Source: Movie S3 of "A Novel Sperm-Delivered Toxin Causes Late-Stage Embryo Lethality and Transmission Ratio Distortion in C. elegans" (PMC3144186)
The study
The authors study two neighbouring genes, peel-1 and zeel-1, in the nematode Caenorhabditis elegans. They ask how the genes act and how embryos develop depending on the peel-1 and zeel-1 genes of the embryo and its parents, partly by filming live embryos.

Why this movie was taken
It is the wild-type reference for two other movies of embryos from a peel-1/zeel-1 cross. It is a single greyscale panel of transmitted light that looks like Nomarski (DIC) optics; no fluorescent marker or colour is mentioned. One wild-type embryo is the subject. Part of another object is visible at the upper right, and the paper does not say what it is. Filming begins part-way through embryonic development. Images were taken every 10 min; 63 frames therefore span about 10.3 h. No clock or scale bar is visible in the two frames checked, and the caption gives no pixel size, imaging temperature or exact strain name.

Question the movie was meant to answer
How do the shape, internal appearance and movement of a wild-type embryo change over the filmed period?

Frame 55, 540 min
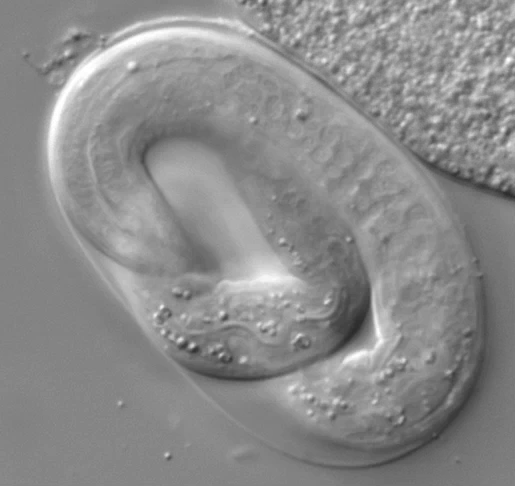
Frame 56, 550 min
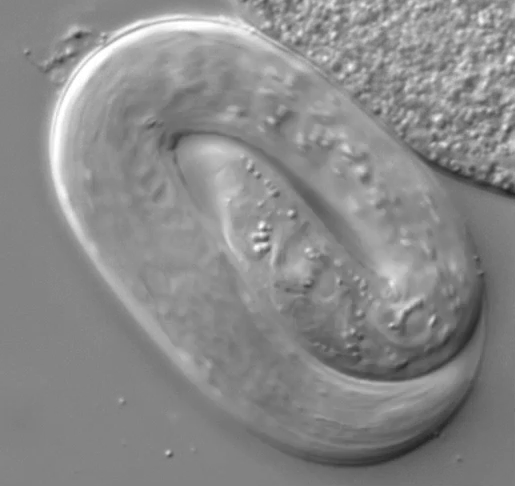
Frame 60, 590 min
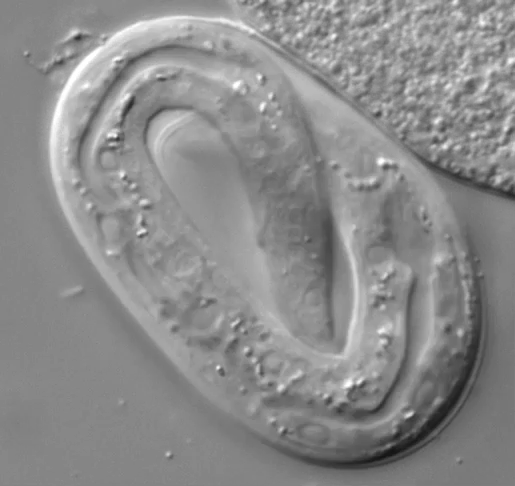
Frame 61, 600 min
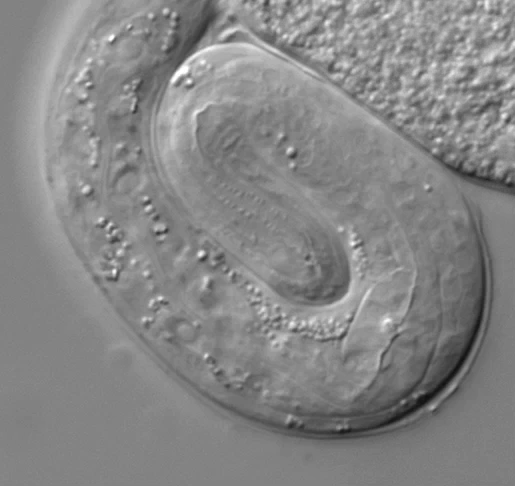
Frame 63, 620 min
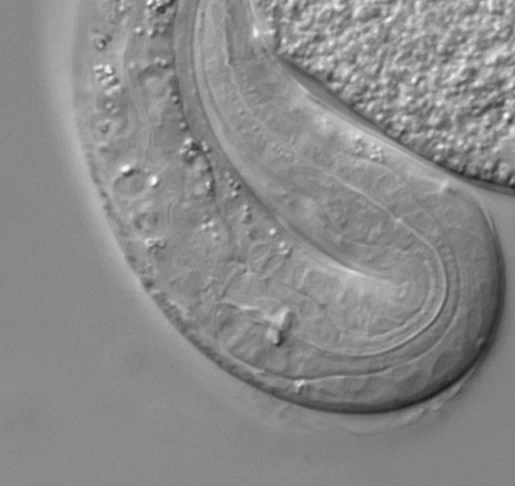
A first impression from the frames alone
Gut lumen appears widely open just before hatching and narrow again just after. Seen: at 580 and 590 min a smooth, granule-free channel, much broader than any earlier gut line, winds between gut granules and large nuclei, with a wide pocket at one end at 580 min. At 600 min, after the shell has opened, only thin lines remain in the gut-bearing arm. Inference: the late embryo may swallow or secrete fluid, inflate its gut and lose that fluid as it hatches. The fluid load could raise internal pressure or shift fluid from around the embryo into it, helping shell rupture. Two successive frames with different postures make a single lucky focal plane less likely, but a body-cavity space or focus could still contribute.

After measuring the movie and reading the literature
Worm embryo's gut looks wide before hatching
In one filmed worm embryo, the two frames just before hatching show a wide, clear channel that is most likely the gut filled with fluid and that stands out in none of the other 22 late frames, but why it opens, whether it truly closes at hatching, and whether it helps hatching are all untested.

What cannot be tested here comes first. There is one wild-type embryo, one focal plane, ten-minute sampling and no gut marker. Gut identity, fluid source and any role in hatching therefore cannot be proved, and the one width measurement that could have shown narrowing at hatching did not.

What is seen: in 2 of 24 late frames, the last two before the shell opens (580 and 590 min), a smooth clear channel runs lengthwise between rows of gut cells with granules and large nuclei. Its edges lie about 13-16 px apart, very roughly 1.3-1.6 um if the egg (538 px) is 50-55 um long. A scan without hand tracing gives largest connected patches of 198 and 94 px in these frames and at most 53 px in the other 22. Total matching area does not separate the frames, because earlier granule-rich frames reach 605 pixels.

The channel's shading runs dark then bright, like the fluid between the coils and opposite to a granule. One of three automatic channel-edge probes and one reference integral disagreed; raw profiles in frame 60 agree. Position and polarity make a fluid-filled gut lumen the best reading, about 80%.

Narrowing after hatching is weaker. By eye the visible gut again shows thin lines at 600-620 min. But automatic widths before and after (10-14 px) overlap those of the wide frames, the visible stretch may differ, and a flattened lumen may be edge-on. I give it 50%.

The cause is open. Swallowing as pharyngeal pumping begins is plausible, as are secretion and water entry. A role in rupture has no evidence; moving fluid from outside the body to inside it within the same shell would not alone raise pressure.

The effect cannot be tested for repetition: both other movies show the same two toxin-affected, arrested embryos. The older one gains smooth sharp-edged spaces in its gut region of unclear identity. Figure 4B, a wild-type embryo labelled just before hatching, shows no obvious wide channel, so generality is not assumed.

The paper does not mention it. The nearest paper opened, PMC8245128, describes fluid-swollen lumens in mutant larvae with obstructed guts. What is left as new is a wide clear channel in one wild-type embryo just before hatching. Classic embryology accounts could not be read, so specialists may already know it.

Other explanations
1. View of a flattened lumen, wide face-on and thin edge-on. For: the embryo rolls; automatic widths overlap between frames. Against: no such channel in frames 45-58 despite many postures, and contrast is several-fold higher in frames 59-60. About 15% for the opening, about 35% for the apparent narrowing.

2. Body cavity or excretory canal. For: no apical marker; the excretory cell distends in the mutants. Against: gut nuclei and granules lie on both sides of the channel. About 8%.

3. Focus artefact. Against: paired sharp edges over more than 100 px in both frames. Under 5% for the channel itself; could contribute to the post-hatch difference.

4. Swelling peculiar to this mounted embryo. For: n=1, and Figure 4B, another wild-type image labelled just before hatching, shows no obvious wide channel in its plane. Against: the movie legend puts hatching about 6 h after the 2-fold stage and the Methods give a similar average for wild type, so timing looks normal. About 20%. This can be true together with the best reading.

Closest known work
Nearest opened: PMC8245128 (passages). C. elegans L1 larvae depleted of PAR-6 or PKC-3 in the gut have edematous luminal swellings ascribed to trapped luminal fluid; controls have a continuous open lumen. Same: fluid can accumulate in the young gut lumen. Differs: obstructed mutant guts after hatching. Left as new: the wide clear channel in 1 wild-type embryo in the 2 frames before hatching.

PMC7035338 (opened, passages): luminal widening in adult ifb-2 mutants; differs in stage and cause.
PMC9448323 (opened, passages): embryo behaviour to hatching, slow-wave twitch about 1 h before; no gut filling in passages seen.
PMC5612245 (opened, passages): cites Singh and Sulston 1978 for gland secretion just before hatching; not lumen width.
PMC8860247 (opened, passages): embryonic and L1 lumen constrictions; no pre-hatch inflation in passages seen.
PMC4177371 (opened, passages): pre-hatch behaviour; no gut lumen.
PMC12262650 (opened, passages): ex ovo embryos; no lumen filling.
PMC2563036 (opened): no matching passage.
Classic embryology accounts (Sulston 1983) are recalled only, not read.

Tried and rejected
Automatic edge separation for thin lines (frames 57, 61, 62): gave 10-14 px, which does not show narrowing; judged unreliable at low contrast, so narrowing rests on eye readings. Total channel-like area: rejected because granule-rich early frames score as high, 605 in frame 40; largest connected patch used instead, a choice made after seeing the data. Optical integrals: granules in the window and a wrong-sign integral for the frame 60 central fluid made them unreliable; raw profiles used. Assigning the pocket to front or rear gut: not possible. Counting the smooth spaces in Movie S1 as a repeat: rejected, identity unclear. Fluid volume balance: impossible from one plane. Scan of the other movies with the same detector and a reversed-polarity null: not run.

